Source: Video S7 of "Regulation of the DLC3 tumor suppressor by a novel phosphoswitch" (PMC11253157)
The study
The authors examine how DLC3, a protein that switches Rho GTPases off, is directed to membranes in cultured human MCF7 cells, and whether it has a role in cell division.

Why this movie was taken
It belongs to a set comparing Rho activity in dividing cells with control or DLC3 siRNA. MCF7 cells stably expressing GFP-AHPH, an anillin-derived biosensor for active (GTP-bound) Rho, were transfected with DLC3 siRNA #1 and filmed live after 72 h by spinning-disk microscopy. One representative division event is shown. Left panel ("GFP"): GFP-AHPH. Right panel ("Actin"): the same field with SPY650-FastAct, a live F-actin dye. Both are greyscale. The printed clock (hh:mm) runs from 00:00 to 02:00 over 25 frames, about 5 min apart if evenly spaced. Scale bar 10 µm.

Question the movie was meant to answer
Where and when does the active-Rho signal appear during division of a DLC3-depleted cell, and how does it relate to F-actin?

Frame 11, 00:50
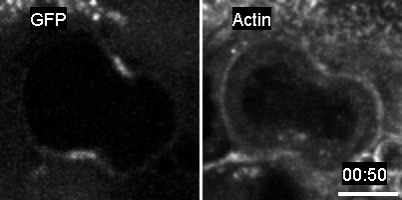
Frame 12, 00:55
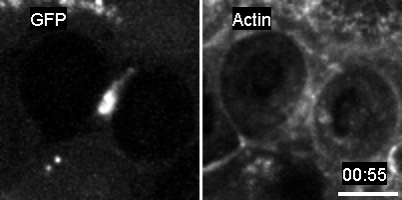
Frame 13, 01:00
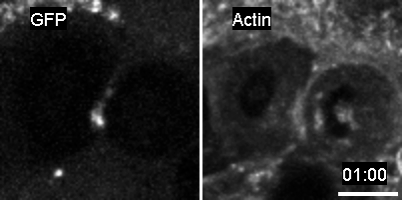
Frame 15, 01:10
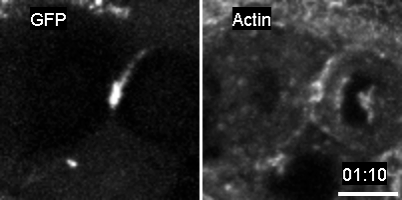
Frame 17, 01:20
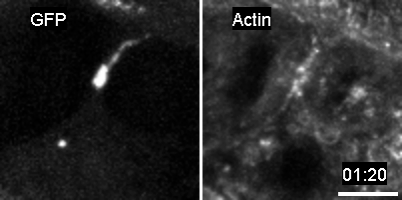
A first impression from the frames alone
Active-Rho signal outlasts ingression by about an hour. Seen: the focus is bright from 00:55 to 02:00 apart from a dip at 01:00 and partial cropping at the field edge. The earlier notes record that the control's focus is only a faint patch from 20 min after its furrow appears, and that a second-siRNA cell keeps a weaker, fragmented patch for at least 50 min. Inference: DLC3 may help switch Rho off after ingression and be dispensable for placing the zone. Alternatives are sensor trapped in a midbody remnant, protection of Rho-GTP by the sensor itself, or cell-to-cell variation.

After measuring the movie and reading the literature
Midbody Rho signal lasts in one control too
After this DLC3-depleted cell pinches in two, a bright spot of the active-Rho sensor stays between the daughters for at least an hour, but one of the paper's two control cells also keeps sensor on its midbody for hours, so the long-lasting spot does not show that DLC3 turns Rho off.

The tests that would settle this, decay curves in many matched cells, rescue, bleaching and a second Rho sensor, cannot be run on these files. The one that could, a control with a marked midbody, came out against the claim.

When a cell divides, active Rho gathers at the furrow and then at the midbody between the daughters. Does a DLC3-depleted MCF7 cell hold that signal unusually long? The movie is siRNA #1: its frames match that column of Fig. 4C.

The observation is real in this one cell. The furrow appears at 00:50 and has closed by 00:55; a compact GFP-AHPH focus then stays to 02:00, the end of the file, above every random placement in 14 of 14 frames. It is not undiminished: the core is saturated, and its area falls from 17.8 to 9.3 um2. Without tubulin, its midbody identity is inferred.

The contrast with control S6 also holds. That focus is bright at 00:45 and only a faint patch from 00:50, 20 min after its furrow. The siRNA #2 cell S8 keeps a weaker, broken patch for 50 min.

The second control decides. In S9 tubulin marks the bridge, and a GFP focus is at its centre to 03:30, about 200 min after furrowing. In 15 of 15 frames from 02:20 it exceeds at least 99% of random placements; between 00:50 and 02:15 neighbouring junctions make it ambiguous. The knockdown S10 is brighter than S9 early and dimmer from 01:50, though display scaling is not matched. Counting cells, late signal is clear in 3 of 3 knockdowns and 1 of 2 controls. That cannot separate the treatments, and the step from 'it lasts' to 'DLC3 switches Rho off' is not supported.

The paper already states the general idea: more sensor at the midbody after depletion, normal furrowing, and DLC3 terminating Rho signalling (Fig. 4D). Fig. S4 plots area from 10 to 40 min: larger in knockdown, nearly equal at 40 min, with unchanged intensity. The published effect is on zone size. Longer persistence is not discussed. The control stills in Fig. 4C appear out of time order (frames 7, 10, 8), so that figure should not be used to judge duration.

Lingering of an anillin-derived probe is expected, since anillin itself stays at the midbody and leaves before abscission. I put about 70% on ordinary retention, perhaps enlarged early by DLC3 loss, and about 15% on true prolongation. Cause and mechanism are untested. As a new finding it scores low.

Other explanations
1. DLC3 loss prolongs Rho-GTP after ingression (first reader). For: S7 and S8 outlast S6; GFP-DLC3 goes to the midbody region in the paper; larger sensor area. Against: S9 (1 of 2 controls) persists; S4C curves nearly meet at 40 min; S4D intensity unchanged; no rescue. About 15% for a true difference in DURATION; a larger early zone is better supported (Fig. 4D N = 57, 32, 14).
2. The S6 midbody moves out of the imaged volume. For: one-frame fall 206 to 30 after a 197-100-206 swing. Against: actin sharpness does not drop, and the Fig. 4C legend calls its stills maximum projections of these movies, which would make a z-shift less likely. About 30% as a contributor; untested.
3. Sensor trapped in a remnant, or protecting Rho-GTP. Not separable from true activity without bleaching or a second sensor; a mechanism within the best explanation.
4. Focus is a junction patch, not a midbody. For: GFP tail along the daughter boundary; bright granular neighbours. Against: arises where the furrow sides meet, tracked continuously. About 10%.
5. Saturation makes the plateau look flat. Partly true: area shrinks while the peak stays at ceiling. It cannot create the focus.
(Rivals overlap, so these do not sum to 100%.)

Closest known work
Nearest: PMC11253157 (source; opened). Same cells and same claim of more midbody Rho sensor without DLC3; differs in plotting area only to 40 min. What is left as new: only that this one cell's focus lasts at least 65 min, which one control matches.
PMC9656288 (passages opened): HeLa; anillin is a 'transient' midbody protein that slowly disappears before abscission. Same: lingering after ingression; differs: full-length anillin, no DLC3, no Rho sensor.
PMC3909275 (passages opened): anillin and septins leave the bridge before Chmp4B arrives; no GAP or Rho sensor.
PMC9683116 (passages opened): endogenous anillin goes to the midbody after ingression; no GAP loss.
PMC4552957 (search abstract only): CYK-4 GAP activity promotes RhoA activation; a different GAP.
No other paper on DLC3 and midbody Rho appeared in the searches.

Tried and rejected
Global threshold segmentation merged the focus with its tail and neighbour junctions; local tracking used instead. Late S6 values follow the brightest pixel near the expected site, so they are upper limits and their percentiles are biased upward; the same bias helps main and S8. Bridge-mask means ignored neighbour junctions, so random placement was added; it gives >=0.99 where the focus is obvious and 0.76-0.9 in some late S10 frames, so it can return a negative. A whole-field focus jump in S6 was tested and not found. My first draft leaned on a z-shift to explain S6; the Fig. 4C legend (maximum projections) made me lower it. S1-S5 not opened: no Rho sensor.

